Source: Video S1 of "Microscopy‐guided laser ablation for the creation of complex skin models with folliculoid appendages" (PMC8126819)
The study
The authors use a pulsed 355 nm laser coupled to an inverted microscope to carve microfeatures in collagen hydrogels populated with human dermal fibroblasts, towards a skin model with hair-follicle-like appendages. The laser scans a set circular area (typically 150 µm across), then the focus is moved in z (30 µm of material per step) and the scan is repeated.

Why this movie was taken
It belongs to the set-up of the ablation conditions in the cell-laden collagen gel, at full laser power. It is a single grayscale view that appears to be transmitted light, with no fluorescent marker. The gel lies against a glass slide. The frames probably step through focal depth at one ablated site rather than through time, but the paper does not say so. No clock, depth labels or scale bar are visible; the exact diameter for this site is not stated.

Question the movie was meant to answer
What does the collagen gel look like at different depths at a site targeted by the laser?

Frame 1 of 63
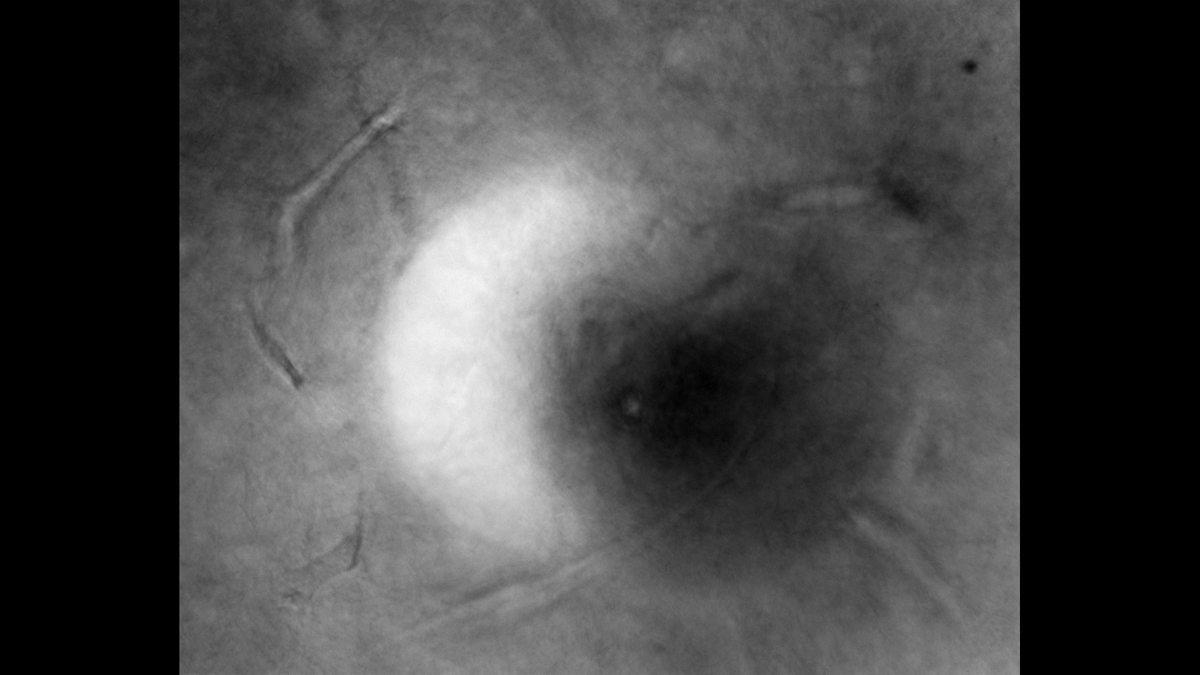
Human dermal fibroblasts live here inside a reconstituted collagen gel, a simplified dermis. In such gels, fibroblasts typically grip fibrils through integrins, pull with actomyosin and spread into spindles with long processes, while the hydrated fibril network carries the load. The pulsed 355 nm laser is meant to break down that matrix locally, leaving a hollow that could later house a hair-follicle-like appendage. The sequence asks how the gel at one targeted site differs with depth, so changes between frames probably reflect focus rather than cell behaviour.

At this level the fibroblasts around the site are elongated, some bent or branched, which shows they had spread and anchored in the matrix; shape alone cannot say whether they are still alive. The gel between them keeps a fine, fibrous-looking texture. The broad bright crescent paired with a dark region suggests that light is being bent by a large refractive boundary out of focus, probably the wall of an ablated cavity or a gas bubble, so the darkness need not mean dense or burnt collagen. A thin process, probably a fibroblast's, crosses the edge of the dark region without a break, which suggests that this plane still holds intact gel there and that any cavity lies mainly above or below it.

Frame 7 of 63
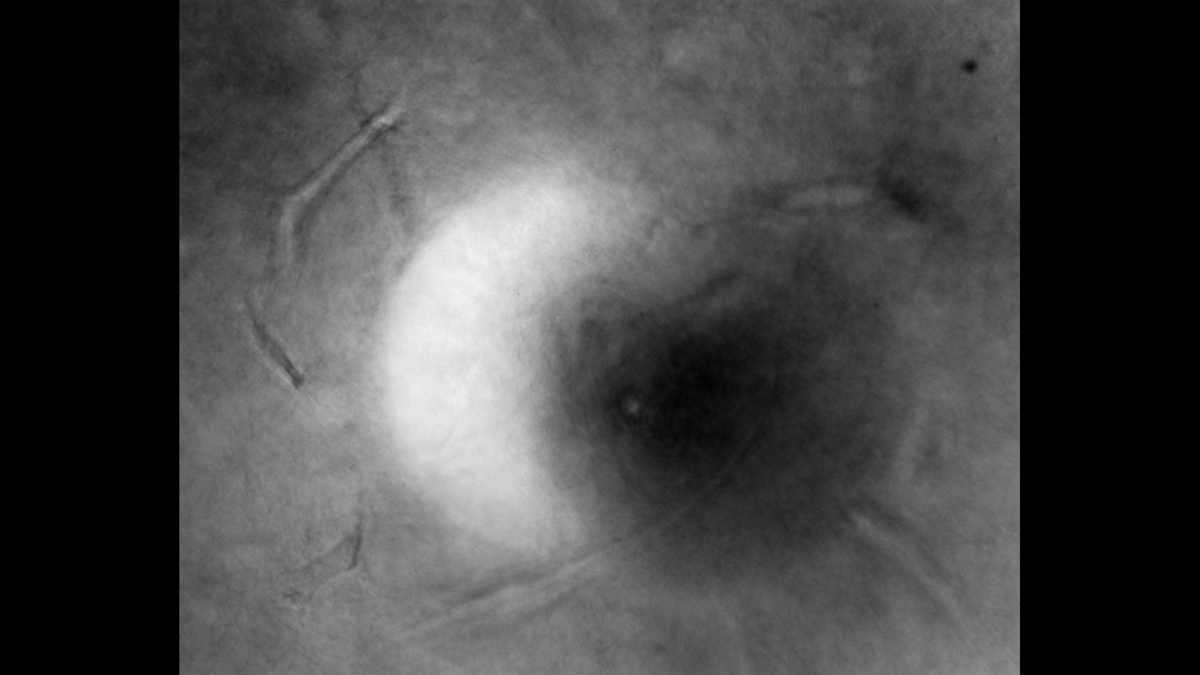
The gel and its fibroblasts have not visibly changed. The bent cell, its branched neighbour and the process crossing the edge of the dark region keep the same outlines and the same sharpness, and the crescent keeps its width. If the frames are depth steps, the focal plane has hardly moved, so this run samples essentially one layer of the matrix and adds nothing yet about the site's depth profile.

If the frames are instead successive moments, nothing here shows ablation in progress: the matrix does not recoil, the fibroblasts do not retract, and the refractive boundary neither grows nor shrinks. That would fit a cavity already cut and mechanically settled, but a stable gas bubble would look the same over a short, unknown interval. The stillness also says nothing about survival, because spread fibroblasts in collagen usually change shape over minutes to hours.

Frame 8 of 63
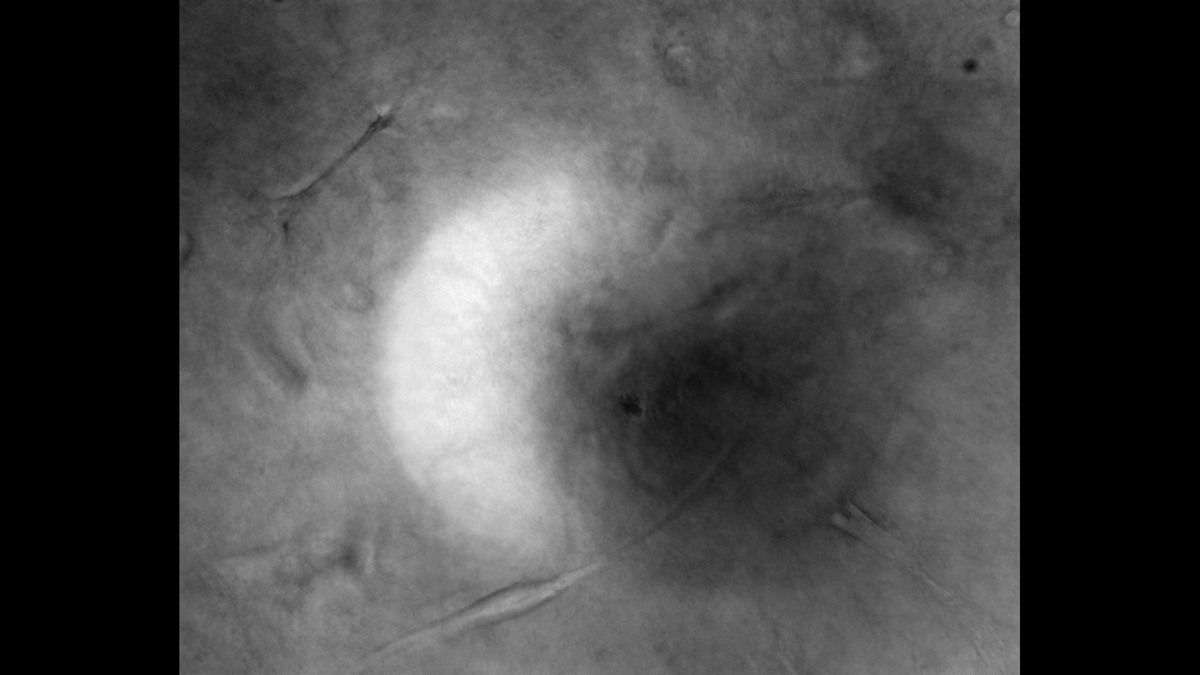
The gel holds its fibroblasts at several levels, and a new layer has probably come into focus here in one step. Below the crescent, a spindle-shaped fibroblast sharpens into a tapered body with a long process reaching over the dark region. Meanwhile the small branched cell and the short cell beneath the bent one blur in place. Living cells would not all change like this in one frame without moving, so refocusing explains it better than contraction, retraction or death.

The process crossing the dark region is clearer here than before, so the layer holding it lies nearer this plane, and a fibroblast still spans part of the site's edge at this level. A small spot inside the dark region turns from bright to dark without shifting, as a refractile particle does when focus passes through it; it could be debris, a tiny bubble or locally damaged collagen. The crescent barely changes, so the boundary bending the light probably still lies well outside this plane.

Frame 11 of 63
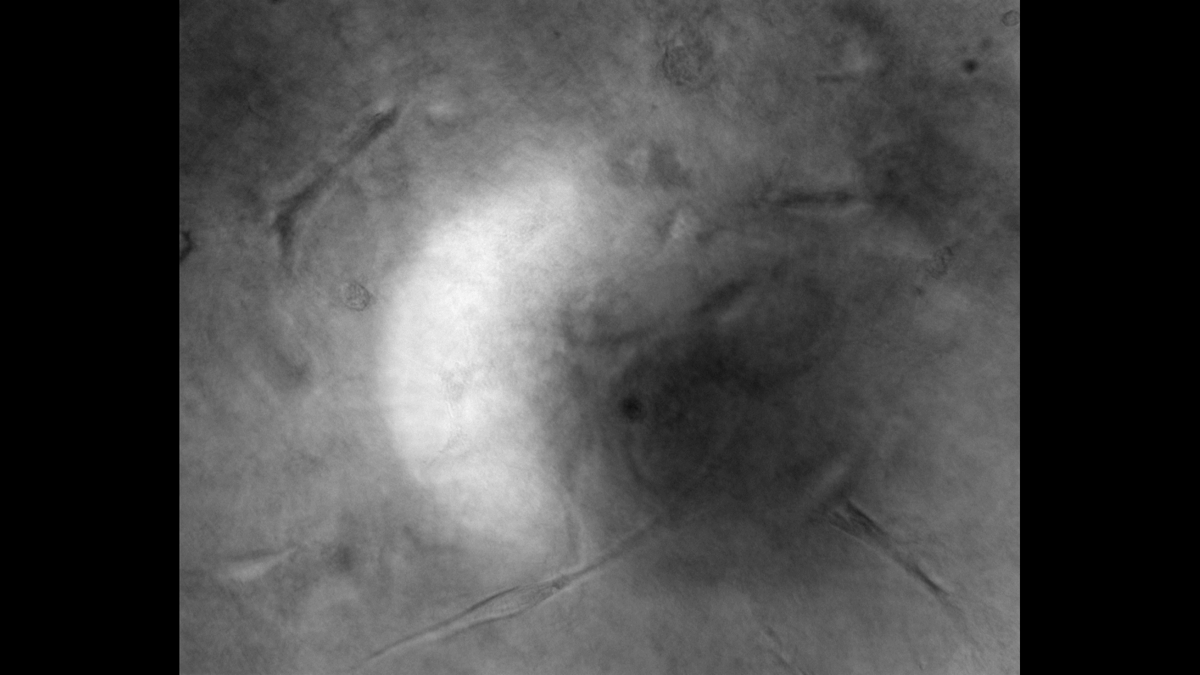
The gel has another layer of cells here, probably reached by one more focal step, after which nothing changes. Two rounded, granular cells sharpen, a larger one out beyond the crescent and a smaller one beside its outer edge. Their shape contrasts with the spindles around them: in collagen, rounded fibroblasts have either not yet spread or have lost their grip, as stressed or dying cells do. Without a viability marker the two cannot be told apart, and the larger cell's distance from the site argues against simply blaming the laser.

The spindle below the crescent shows more internal detail while the far end of its process fades over the dark region, so this cell probably runs obliquely through the gel rather than retracting. The spindle on the opposite side sharpens along its length. Faint curved outlines now show inside the dark region, possibly an out-of-focus cavity or bubble edge, but no clear wall is resolved.

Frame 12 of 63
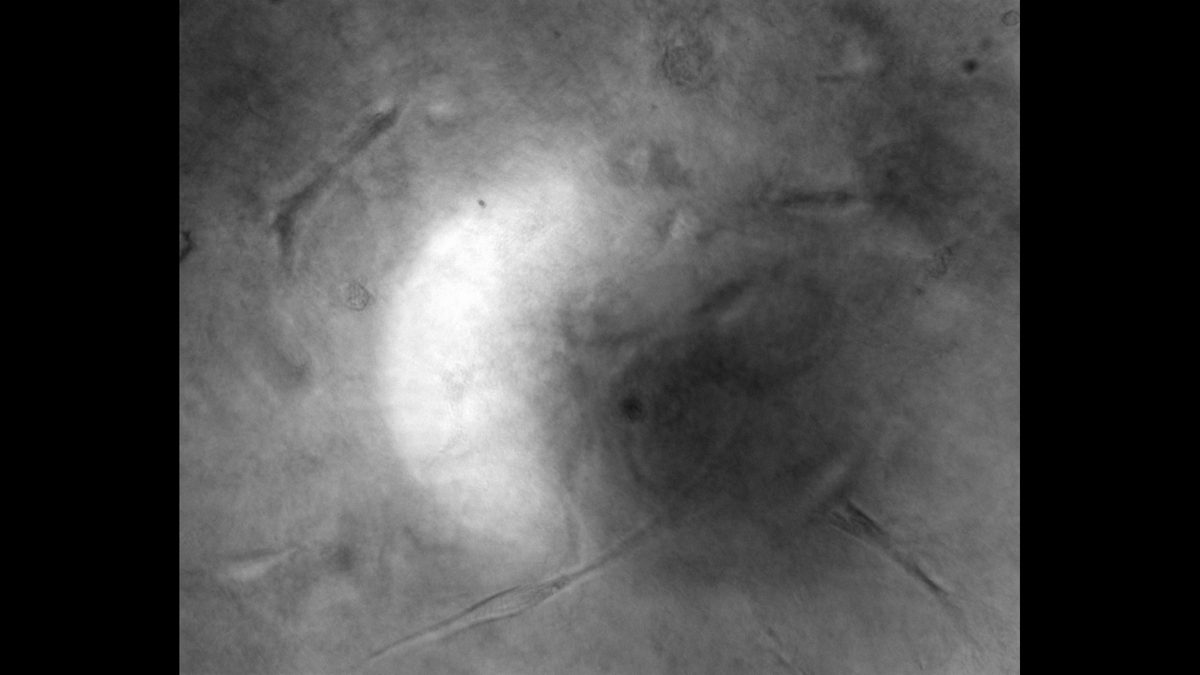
The gel gains a small, sharply defined dark spot at the outer rim of the crescent, where the matrix looked uniform one frame earlier, while the surrounding fibroblasts keep the same outlines and sharpness. The fine pattern of cells and fibrils is otherwise unchanged across the field, so a focal step, even a small one, is unlikely. This weakens my assumption that every abrupt change here is a depth step.

The spot could be a fresh microlesion: tightly focused 355 nm pulses can cause local breakdown in collagen, leaving a damaged spot or tiny gas bubble. A drifting particle is also possible. The whole field brightens in the same step, the far gel and the dark region as much as or more than the crescent, so this is a change in lighting or exposure and says nothing about collagen being removed. No nearby cell or fibril recoils yet, so any damage would be very local. More spots accumulating at this fixed focus would support ablation in progress.

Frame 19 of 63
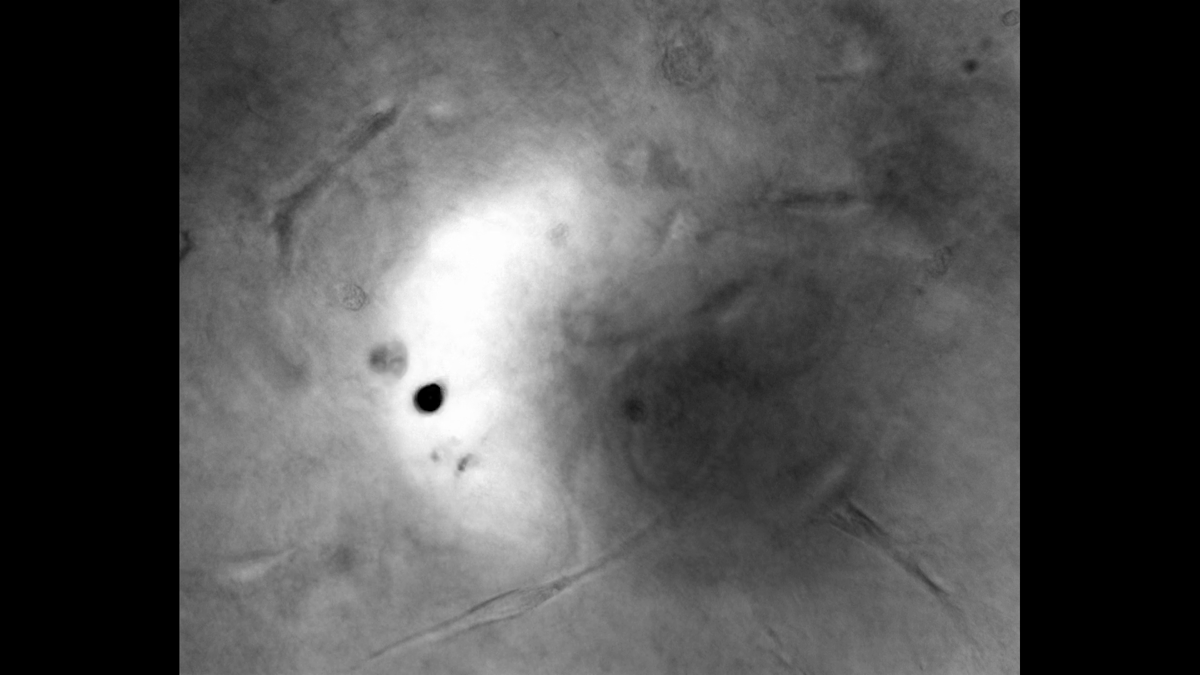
The laser is now almost certainly cutting, and the collagen responds with short-lived bubbles and a small outward recoil. A few tiny bubbles cluster at the crescent's upper rim, disappear within a frame, and are replaced by others progressively further down the crescent, including an oblique row across it and larger ones at its outer side, now one dense, sharp-edged sphere. That march suits a scanned focus. Cavitation itself is over in under 30 µs in other hydrogels (PMC7403306), so bubbles caught here in successive frames are probably leftover gas.

The fibroblasts keep their shapes and focus, but the fibrils and cells around the crescent shift away from it together, starting with the first bubble cluster and mostly complete by frame 17. The shift is under 1% of the crescent's height and fades with distance, as expected if cutting tensed fibrils lets the rest pull back; bubble pressure could also push it. This makes real time at fixed focus the better reading and supports the earlier spot as the first microlesion.

Inside the crescent, a faint granular patch and thin strand, possibly a fibroblast and its process, disappear as bubbles cross them, the strand last. A small new granular mark remains at the inner upper side after the first bubbles there clear; it may be damaged matrix.

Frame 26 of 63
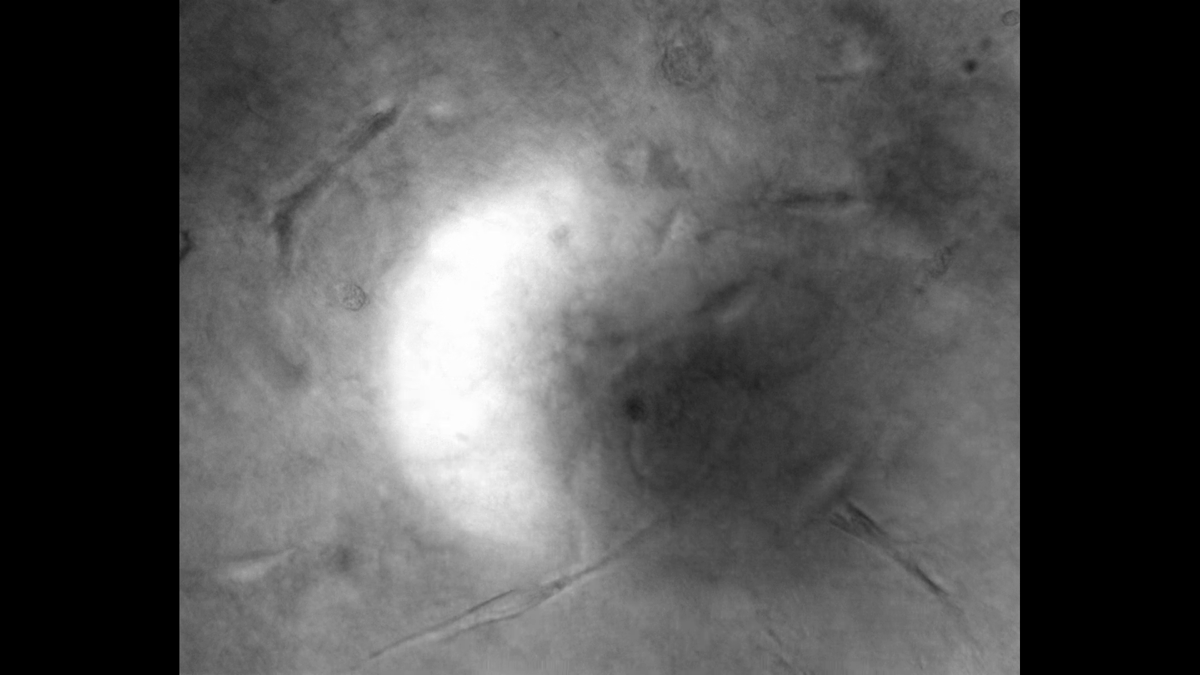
The collagen stops producing visible bubbles, and the gas left by the laser is reabsorbed. The dense bubble shrinks almost in place through frame 22, faster as it gets smaller, and is gone by frame 23. That favours dissolution over drift: surface tension raises the pressure inside a small bubble and drives its gas into solution, while the matrix probably holds it in position. One last small bubble cluster just beyond it clears within a frame, and no new ones follow, so the scan has probably paused, finished or moved to another depth.

The surrounding matrix does not spring back. On the crescent's outer side it stays shifted outward with the bubbles gone, so gas pressure is not what holds it there; released fibril tension explains this better, although altered refraction at the site could mimic part of the shift.

The crescent is now smoother, and a thin curved line separates a texture-free area from still-fibrous gel at its lower end. This looks like the edge of a freshly cleared zone, perhaps a fluid-filled gap. The strand does not return, in a part of the crescent that is not overexposed, which strengthens the case that it was cut; glare still hides much of where the granular patch lay. The rounded cell just outside and the spindle below remain, so gross damage stays local; their viability is unknown.

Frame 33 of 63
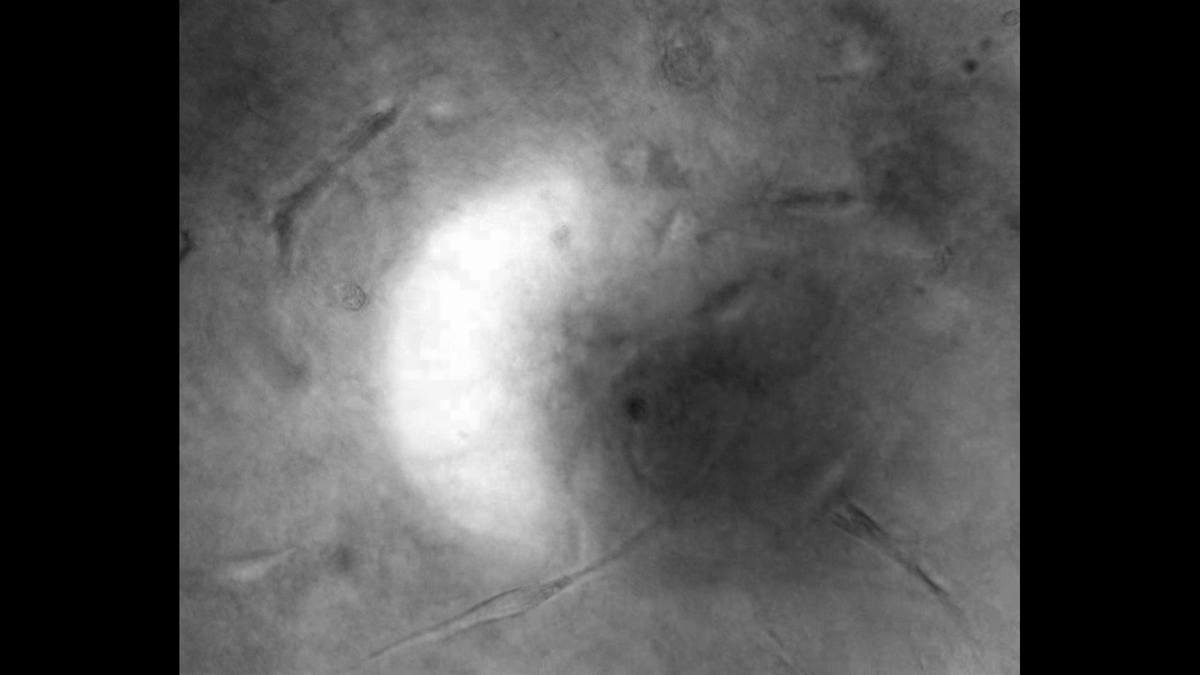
The gel is mechanically quiet: no further ablation shows within the crescent, and the surrounding collagen keeps the slightly widened position it took during cutting. On the crescent's outer side the matrix is still displaced outward by about the same amount as when the bubbles vanished. A lasting shift with no gas left to push it suggests that fibrils under tension were cut and have settled into a new balance, which the fibroblasts' own pulling may have set up before the laser fired; whether these cells were still pulling is not shown.

The bright region stays smooth with no bubbles reappearing, which supports a lasting local change in the matrix rather than glare from gas. The faint curved line across its lower part also persists; it appeared only after cutting, so it is probably the margin of the cleared zone rather than a surviving fibril.

On the far side of the dark region, an oblique granular strip stays in place. It was already there before the first bubbles, so it is not a product of this scan and may be a cell fragment or thin process. The spindles and both rounded cells hold their shapes and the focal plane is unchanged. Over this unknown interval, stillness cannot tell living fibroblasts from dead ones.

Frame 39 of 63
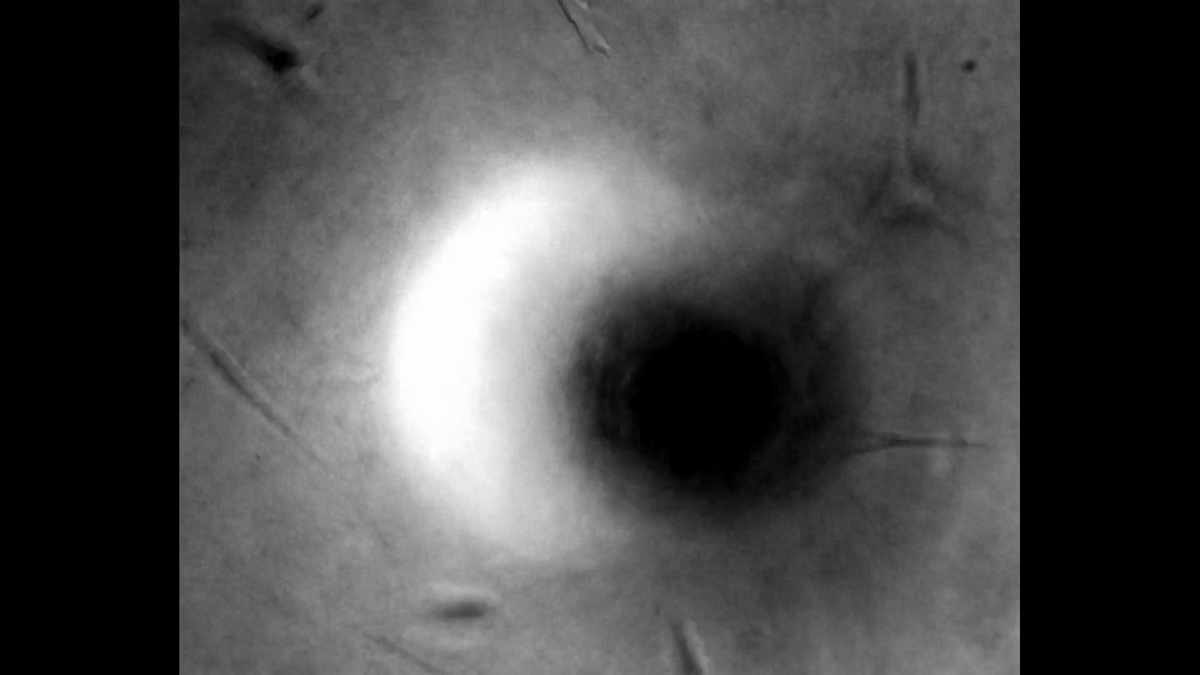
The gel's successive cell layers now come into view as the focus sweeps in depth, since fibroblasts across the whole field exchange sharpness together, far too coherently for migration or death. The rounded cells and long spindle fade. The short cell beneath the bent one and the small branched cell resharpen, and the spot in the dark region turns bright again, reversing the frame 8 change. The focus has therefore probably gone back through the opening layer and beyond it.

There, a different population appears, including a stellate fibroblast with several processes and a spindle reaching the dark region's edge. Spread cells thus occupy several depths close to the site, though their viability is unknown.

The dark core deepens and its edge tightens, with fine streaks along one side. This supports the idea that the main refractive boundary lies outside the opening plane, as a cavity wall or trapped bubble. Its apparent growth probably reflects approaching focus rather than further ablation.

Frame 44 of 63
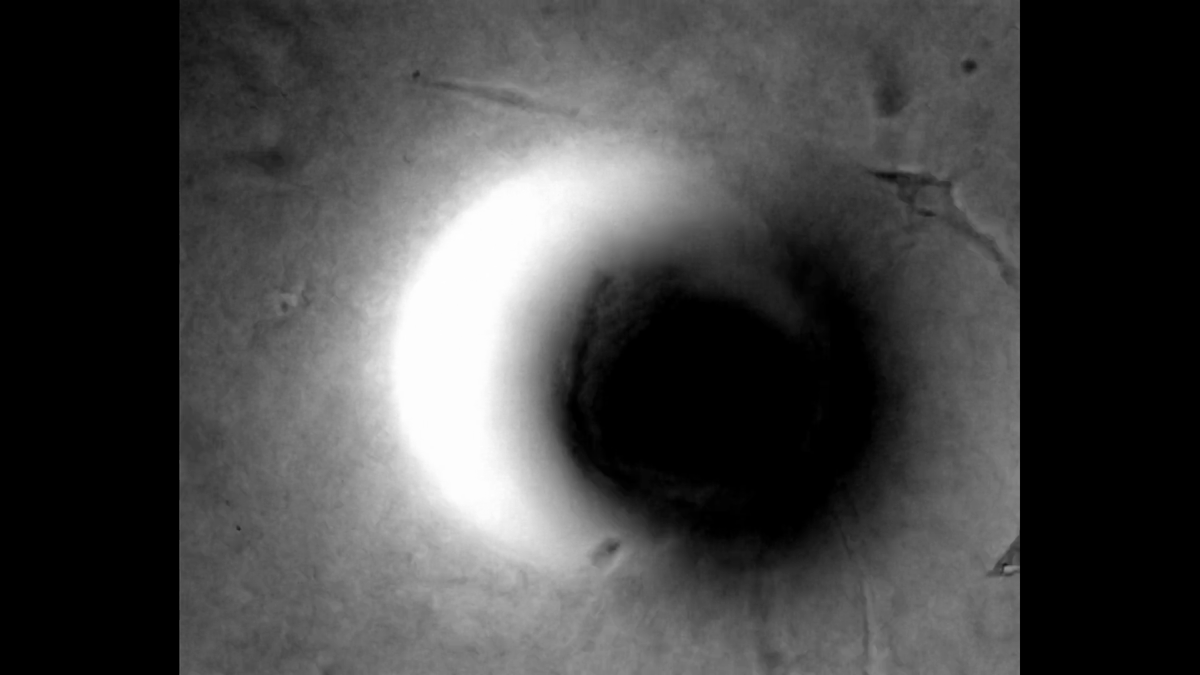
The gel is being read at successive depths, and it appears to hold a deep hollow with a rough collagen margin. On the crescent side, the fine streaks sharpen into a folded, layered border around the dark core, as torn or compacted fibrils lining a cut would look. A free gas bubble should have a smooth rim, so this favours a cavity wall, although gas trapped inside could still supply the smoother edge of the core. The core widens gradually, then abruptly in the last step, as fibroblasts elsewhere swap in and out of focus, so a changing cross-section or refraction explains it better than new cutting. Darkness here probably means light deflected away from the objective, not burnt matrix.

The earlier stellate cell and the spindle at the core's edge fade, while a different branched fibroblast with a long process and a slender spindle beyond the crescent sharpen. Spread cells therefore persist near the site at this depth too, suggesting laterally confined damage. A small compact body now resolves at the crescent's lower tip, possibly a rounded cell or ablation debris.

